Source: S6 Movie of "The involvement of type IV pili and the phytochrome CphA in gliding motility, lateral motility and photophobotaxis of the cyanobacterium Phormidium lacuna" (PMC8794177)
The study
The authors disrupt single genes in Phormidium lacuna, a filamentous cyanobacterium without heterocysts (order Oscillatoriales), by inserting a kanamycin resistance cassette. They compare mutants in type IV pilus genes and in a phytochrome gene with wild type, on agar, in liquid and under light from below.

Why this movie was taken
It is the liquid-culture recording of the pilB mutant; similar movies exist for wild type and other mutants. PilB is the proposed ATPase motor protein for pilus extension. Filaments were grown for 5 days without kanamycin, cut and separated with an Ultraturrax rotating knife, and 8 ml of suspension was put in a 5 cm Petri dish without agar. Single panel, transmitted-light colour microscopy, 10x objective, no fluorescent marker; the filaments appear green without any added label. The paper states recordings of 30 s, not time lapse. No clock or scale bar is printed, and many frames in the file are duplicates.

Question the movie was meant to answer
Do pilB mutant filaments move in liquid medium, and if so, which ones, how and how much?

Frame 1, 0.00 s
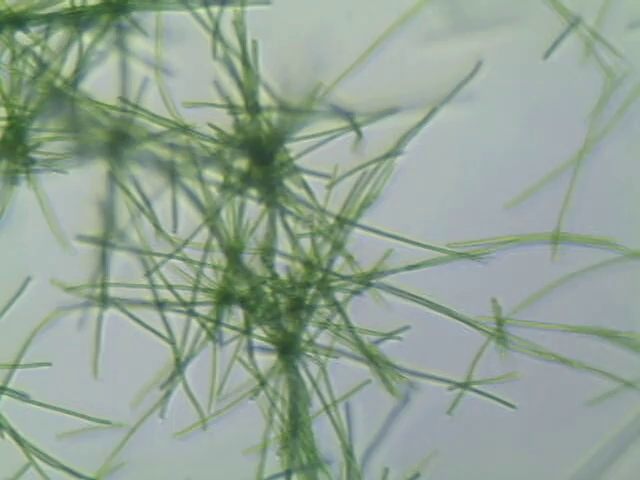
The system is *Phormidium lacuna*, a cyanobacterium whose cells are joined end to end in unbranched filaments, so any movement needs many cells to push in the same direction. Their own photosynthetic pigments provide the contrast. In related filamentous cyanobacteria, gliding is attributed to type IV pili working with secreted polysaccharide: pili extend, attach and retract, pulling the filament along its long axis, with reversals. PilB is the proposed ATPase that drives pilus extension. Without it, filaments should carry few or no working pili, so the test is whether any still move in liquid, where there is no agar to grip and neighbouring filaments or the dish offer the main surfaces.

At the start, the mutant filaments are mostly gathered in a loose network, with bundles converging on dense nodes and free ends radiating outward. Others lie singly or in small groups at the edge. Most are stiff and straight, some gently curved, and several are blurred because the network extends in depth. The nodes show that filaments associate without PilB, but not how: sticky slime, incomplete separation by the knife or residual motility could each contribute. One frame cannot show movement; sliding along a filament's own axis would suggest active motility, whereas shared sideways drift would suggest flow.

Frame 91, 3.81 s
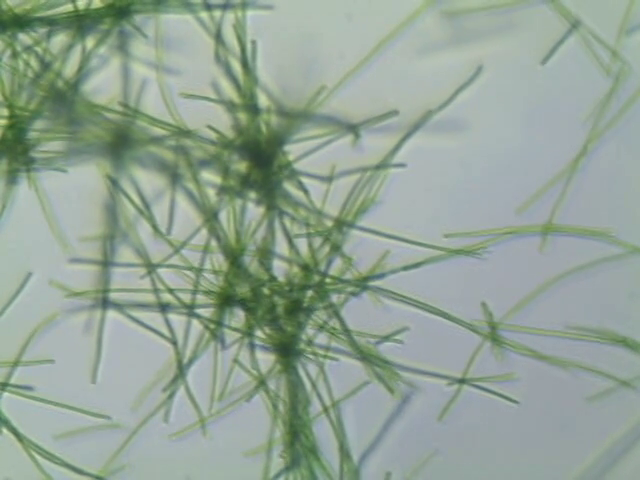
The mutant filaments are not frozen, but the network shows no net migration: its dense nodes hold position while individual filaments swing or shift around them. The clearest mover is a filament beside the upper node. It pivots like a stiff rod, its outer end dipping as its inner part rises, turning fastest in the first two seconds and then settling. The decelerating turn could be a release of elastic strain at a sticky contact, a brief push by a neighbour, or drag from liquid.

At the edge, loosely attached filaments and the small bundle drift by less than a filament's length, in differing directions. One crossing that bundle appears to extend outward roughly along its own axis, which could be residual gliding or passive displacement of the bundle. The differing directions and fixed nodes argue against one uniform current, although local eddies remain possible. Without sustained lengthwise sliding, these movements do not establish motor activity independent of PilB.

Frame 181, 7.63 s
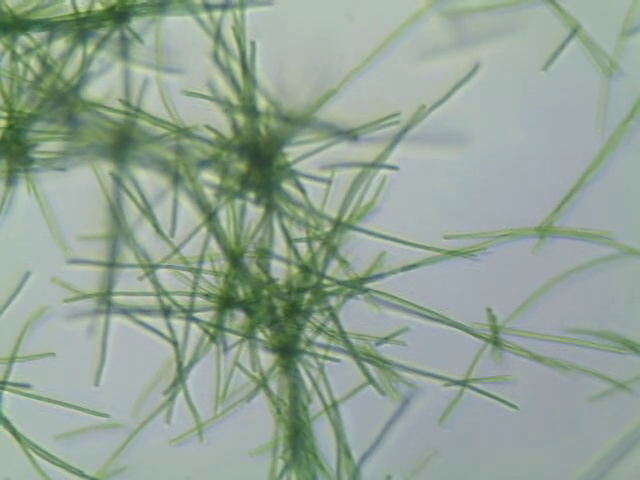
Contacts between mutant filaments release and rearrange while the dense nodes still hold position. Beside the upper node, the inner end of the short filament seen earlier stays against a neighbour until about 5.7 s, then peels off over roughly 0.7 s, from its tip-side contact inward, and the filament swings into a slightly bowed, nearly level pose. A hold followed by a faster release fits elastic strain freed from a sticky contact, but a release lasting over half a second is no sharp recoil, so liquid drag turning the rod off its neighbour, or an unseen push, fits about as well.

At the edge, two filaments that crossed like open scissors gradually close until they lie almost parallel. Such alignment increases the surface they share and could begin a bundle. Adhesive slime could zip them together, but liquid drift or residual force generation could too; PilB-driven pilus extension should be unavailable. Both filaments mainly reorient, with no clear sustained travel along their axes, so these contact changes show that the mutant can move without establishing active gliding.

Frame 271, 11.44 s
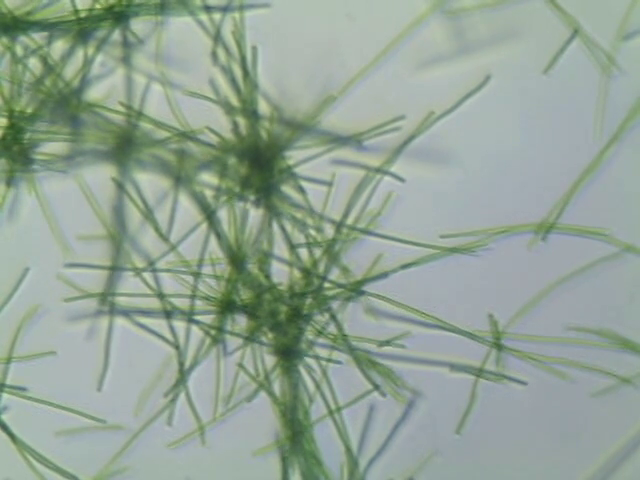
The mutant filaments keep reorienting about their contacts, but none shows clear, sustained gliding. Beside the upper node, the released short filament continues to turn slowly, its outer end dipping as its inner end rises. It also shifts outward by only about a tenth of its length, without the earlier quick jump. A nearby long filament swings its free end sideways while its base stays in the network, as expected of a stiff, anchored rod.

Below, a filament radiating from the lower node swings its tip the opposite way. By about 9.5 s it lies almost in line with an overlapping filament that it had crossed. Adhesive slime could hold such pairs, although overlap in depth can mimic contact.

Several ends on this side shift outward together, so gentle local flow probably contributes, but their opposite turns also require differing tethers, eddies or residual forces. The dense nodes still stay put. PilB loss therefore leaves bending and pivoting possible; pilus-driven travel remains undemonstrated.

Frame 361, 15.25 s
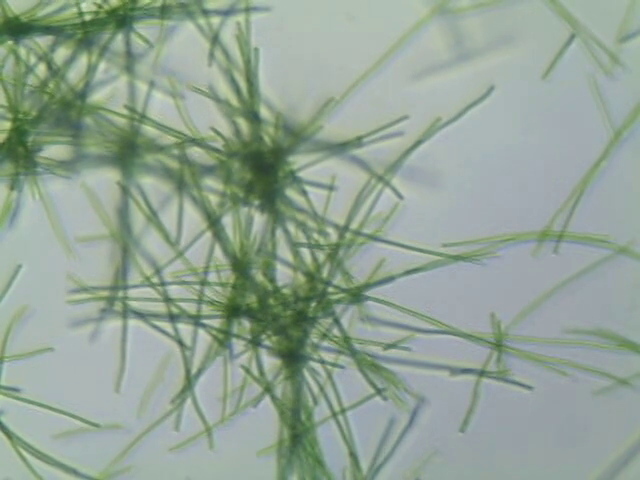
The mutant network shifts slightly as a whole while its filaments keep pivoting about their attachments: the dense nodes move together by about one filament width, downward and toward the open liquid. Left of the lower node, the free end of one long filament swings down toward its neighbour, closing most of the gap by about 13.5 s. It then backs off a little, leaving about a third of the original gap. This small reversal argues against slime zipping the pair together and suits changing drag on a flexible, tethered rod, though the two may lie at different depths. A filament hanging nearby swings its tip toward the node in the same rotational sense, so local flow probably contributes, but the almost still neighbour shows that flow does not act equally on all.

At the edge, a closely aligned pair opens slightly at one end, and a short filament beside it pivots to lean the opposite way. At the lower left edge, a long filament and the short dark one lying against it both draw back along their length by about one filament width. A shared pull or flow could move both. The released filament beside the upper node keeps steepening. Passive pivoting still explains most of this better than pilus-driven gliding.

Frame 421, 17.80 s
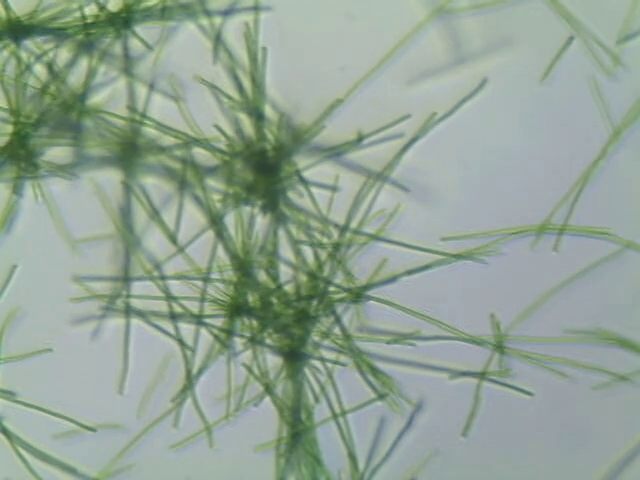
The mutant filaments continue to pivot, and one close approach proves reversible. Left of the lower node, the long filament that had swung toward its neighbour keeps swinging back up, roughly doubling the gap at their free ends while both bases stay in the network. Shifting drag on tethered, flexible rods explains this more easily than adhesion, although brief pulling or pushing at a hidden contact remains possible.

Around the upper node, several projecting ends shift slightly outward or upward while the dense core barely moves. A long filament reaching toward open liquid instead swings its tip up and back. Most sparse filaments at the edge barely move, but at the lower left edge a long filament keeps drawing back along its axis, by nearly another filament width. The short dark filament beside it retreats at the same time and in the same direction. That shared retreat points to a common pull or current rather than a motor in one filament, but their other ends are out of view. These unequal responses fit weak local flow acting on differently anchored filaments, and residual gliding without PilB remains undemonstrated over this short interval.

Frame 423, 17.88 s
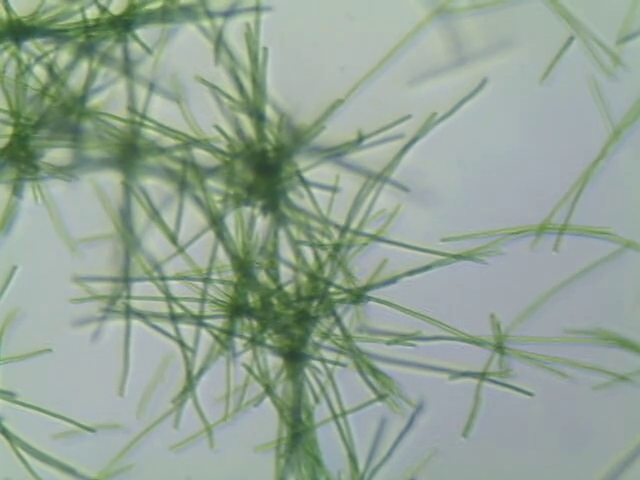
The mutant network suddenly lurches. The left node, the bundle above it and the strands between the left and upper nodes all jump downward together by a third to two fifths of a filament width within 0.08 s. The upper node moves about half as far, the lower node less still, and the sparse filaments at the right-hand edge do not move at all. Those still filaments rule out a knock to the camera or dish as the whole cause.

Before this the same parts were creeping more than ten times slower, so something pushed the mass abruptly, most likely a pulse of liquid acting on filaments suspended above the floor, or the release of a hidden tether. The step is far too fast for gliding: wild-type *P. lacuna* moves at about 1 to 2 micrometres per second on dish plastic (PMC13383048), or under 0.2 micrometres in this interval. Filaments of many orientations move the same way and none slides along its own axis, so the event supports passive transport of a loosely linked network. It says nothing about whether slow gliding persists without PilB.

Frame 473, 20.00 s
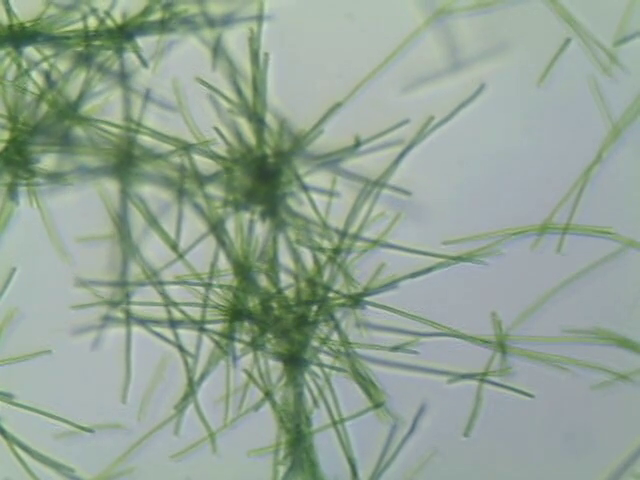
The mutant network is now yielding as a loosely connected body. The upper, lower and left nodes all sink together by about one filament width, and the distance between the upper and lower nodes hardly changes. Several tips left of the lower node move the same way, gradually, while sparse filaments at the edge and the outer ends on the right barely move. Those nearly still neighbours rule out movement of the dish or camera as the sole cause. A gentle current, acting most strongly on filaments suspended above the floor, would explain this; an out-of-focus filament near open liquid also shifts. The nodes are therefore slow to move, not anchored firmly.

Short-range rearrangement continues. A tip right of the lower node swings downward, and strands joining the left node close a gap in projection, perhaps at different depths. A filament crossing below the lower node may slip outward by about a twentieth of its length, but it also moves sideways and does not establish gliding. PilB-independent motor activity remains undemonstrated.

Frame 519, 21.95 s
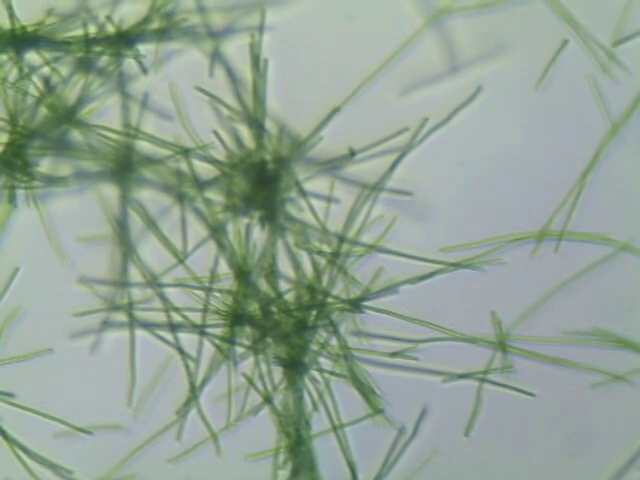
The mutant network keeps yielding to the same slow drift, which now reaches further. The upper node and the filaments projecting above it sink by about one filament width, and the lower node by almost as much. At the open right-hand side, the arched filament and the long network filaments ending beside it sink by a similar amount, while the crossing filaments lower at that edge stay almost in place. Because the nodes' filaments are interlocked or stuck together, a weak push, probably from liquid flow or settling, carries them as a group; if each were gliding under its own power, they should move along their separate axes. The arched filament moves sideways to its own length, which a motor pulling along the axis would not produce.

Responses still differ locally. Right of the upper node, one projecting filament swings down while the tip below it stays put, narrowing the gap between them. In the fan left of the lower node, the middle tip dips while the one above rises slightly, widening theirs, and a hanging filament swings its free end inward. This fits rods tethered differently or lying at different depths. No filament in the network clearly slides lengthwise, so gliding without PilB remains undemonstrated, though two seconds could miss slow travel.

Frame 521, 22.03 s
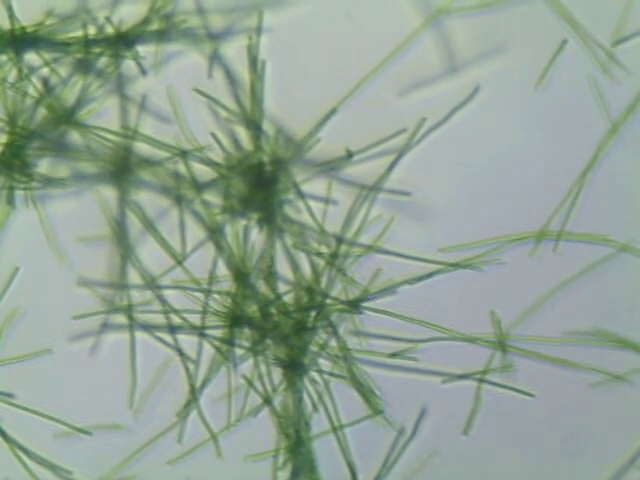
The upper part of the mutant network appears to get a brief, shared push: its node and the filaments projecting from it shift sideways, toward the left node, and slightly down by about half a filament width or less. The filaments keep their angles and spacing while they move. Sparse filaments at the edge shift much less, mostly within the range of frame jitter, so a small camera movement may add to the shift but does not easily explain the difference.

If the frame timing is right, this is probably faster than the micrometres-per-second gliding of related cyanobacteria, although duplicated frames make the speed uncertain. Filaments pointing in many directions moving together fits liquid carrying a loosely linked mass, probably suspended higher in the dish, better than separate motors pulling along each filament's axis. No filament slides lengthwise and no contact visibly breaks. The interval is too short to exclude slow gliding without PilB.

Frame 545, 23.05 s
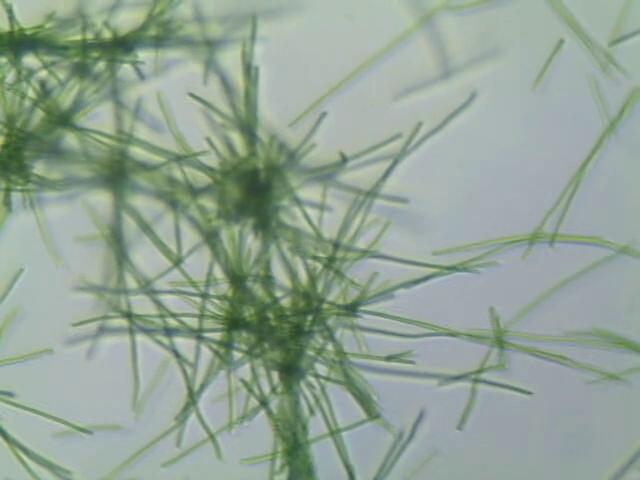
A chance alignment or weak contact between two mutant filaments comes apart. A long filament reaching toward open liquid overlapped the tip of a short, steep filament projecting from the upper node. By about 22.5 s they form two separate lines, after which the gap widens more slowly. The short one moves with the node, while the long one's inner end swings upward. They part with no visible stretching or snap-back, so any slime joining them was weak, or they lay at different depths.

The drift of the upper node continues: filaments pointing in many directions shift together by about one and a half filament widths, as much down as toward the left node. The lower node follows by about one width. The blurred filament in open liquid moves the same way, while those in the lower left edge stay put. This strengthens the case for flow acting above the floor. The long filament's inner end was hidden earlier, so its exposure cannot be read as gliding; PilB-independent propulsion remains undemonstrated.

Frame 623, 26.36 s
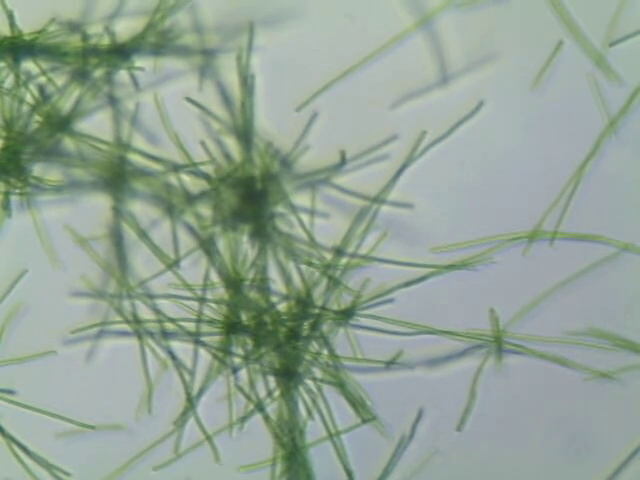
Local turning continues in the mutant network alongside its shared drift. Right of the lower node, a long filament swings its outer end toward its neighbours, fastest in the first second, then slows and blurs among them. An overlapping filament lifts with it. Drag on loosely tethered rods, perhaps tilting out of focus, explains this; release of strain or residual force is less certain.

The upper node drifts on by about one and a half filament widths, down and toward the left node, and the blurred filament in open liquid also sinks. Yet the long filament between them moves the other way: its inner end withdraws outward gradually, by nearly three filament widths along its own axis, while shifting almost two widths sideways. This is a candidate for lengthwise travel. The large sideways component shows that something other than an axial motor also acts on it; its outer end is out of view, and currents can differ with depth, so gliding without PilB remains unproven. One uniform current no longer suffices. Sparse edge filaments hardly move.

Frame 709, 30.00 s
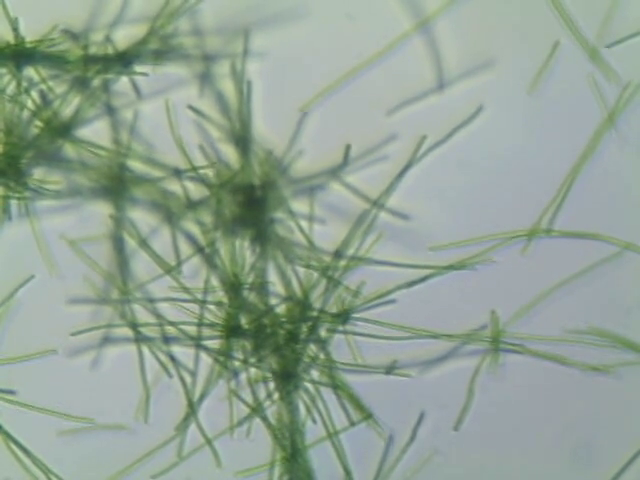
The mutant network ends the recording as it began: linked filaments pivot and contacts come and go, without clear travel under their own power. The upper node and the blurred filament in open liquid sink by about another filament width, and some blurred filaments left of the lower node also dip, consistent with flow or settling acting above the floor.

The best gliding candidate weakens. The long filament's inner end shifts only about one filament width, and its visible length moves sideways too. The short filament beside it swings back, so their tips meet again in projection; renewed adhesion is only possible.

Elsewhere, one filament left of the upper node tilts toward its neighbour, against the drift, while an overlapping pair at the lower edge opens. Differently tethered rods explain these opposite responses. Thirty seconds shows that *pilB* filaments can be moved and reoriented in liquid; it neither demonstrates PilB-independent gliding nor excludes slow motility.

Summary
*Phormidium lacuna* moves as whole filaments. In related cyanobacteria, pili extend, grip, retract and work with slime to pull a filament lengthwise. Without PilB, extension should fail, yet the mutant filaments still cling in nodes and bundles. Through about 17.8 s they mostly pivot at contacts: a short filament beside the upper node hangs up, then peels free between about 5.7 and 6.5 s, and a crossed pair at the edge closes by about 7.6 s. The nodes creep about two filament widths. At 17.88 s the left and upper parts of the network lurch together within one frame step, and drift then runs faster to 30 s, with a second shared push at 22.03 s. Upper, lower and left nodes all sink, the upper one by about six filament widths. Filaments of many orientations travel together, as expected if liquid pushes a loosely linked mass.

A short filament in open liquid travels over half its length by 30 s, roughly along its axis but in the same direction as blurred filaments drifting nearby. At the lower left edge, a long filament withdraws lengthwise by about an eighth of its visible length by 17.8 s and a sixth by 22 s, then slips back slightly. The short dark filament touching it withdraws equally and at the same times.

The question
*pilB* filaments do move in liquid: network filaments pivot, swing and drift together, while many sparse edge filaments barely shift (0.00, 11.44 and 30.00 s). Most of this fits flow, settling and tethered rods turning in the liquid. No in-focus, fully visible filament slides steadily along its axis independently of its neighbours. In the paper's wild-type liquid movie, by contrast, several single filaments do so, in opposing directions and past still neighbours, some by many filament widths. Wild-type *P. lacuna* glides at about 50 micrometres per minute in red light and 130 in darkness on dish plastic (PMC13383048), so 30 s should bring tens of micrometres of travel. Normal gliding is therefore probably lost or greatly slowed without PilB, although slow residual motility is not excluded. The two movies differ in magnification or density, and there is no scale bar or killed control.

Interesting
1. The lower-left filament slides along its axis together with a touching neighbour, while other filaments nearby hold still. The shared timing favours a common tug or current. Residual propulsion could instead come from a second PilB-like ATPase, known in some cyanobacteria (PMC12288463), or from slime secretion, proposed for another *Phormidium* (PMC4284469). Confidence that it moves is good; that it is active, low. Track isolated, fully visible filaments for minutes, with beads reporting flow, beside killed filaments and a *pilA1* mutant.

2. Nodes cohere without PilB, and the upper and lower nodes draw slightly closer, by about a fifteenth, mostly after 22 s, because the upper one sinks further. Slime or entanglement may hold them, and uneven flow or tilting may bring them together. The approach is small and clear only in projection; its cause is uncertain. Stain polysaccharide, image in depth, and compare freshly dispersed wild type and mutant over hours.

3. The lurches at 17.88 and 22.03 s reveal how the network transmits force: whole regions jump together while some edge filaments stay still, so the links hold under a sudden push. Confidence in the jumps is good; that liquid caused them is likely but unproven. Apply measured flow pulses, with beads in the liquid, and compare how far wild-type and *pilB* networks move and whether polysaccharide-degrading enzymes loosen them.

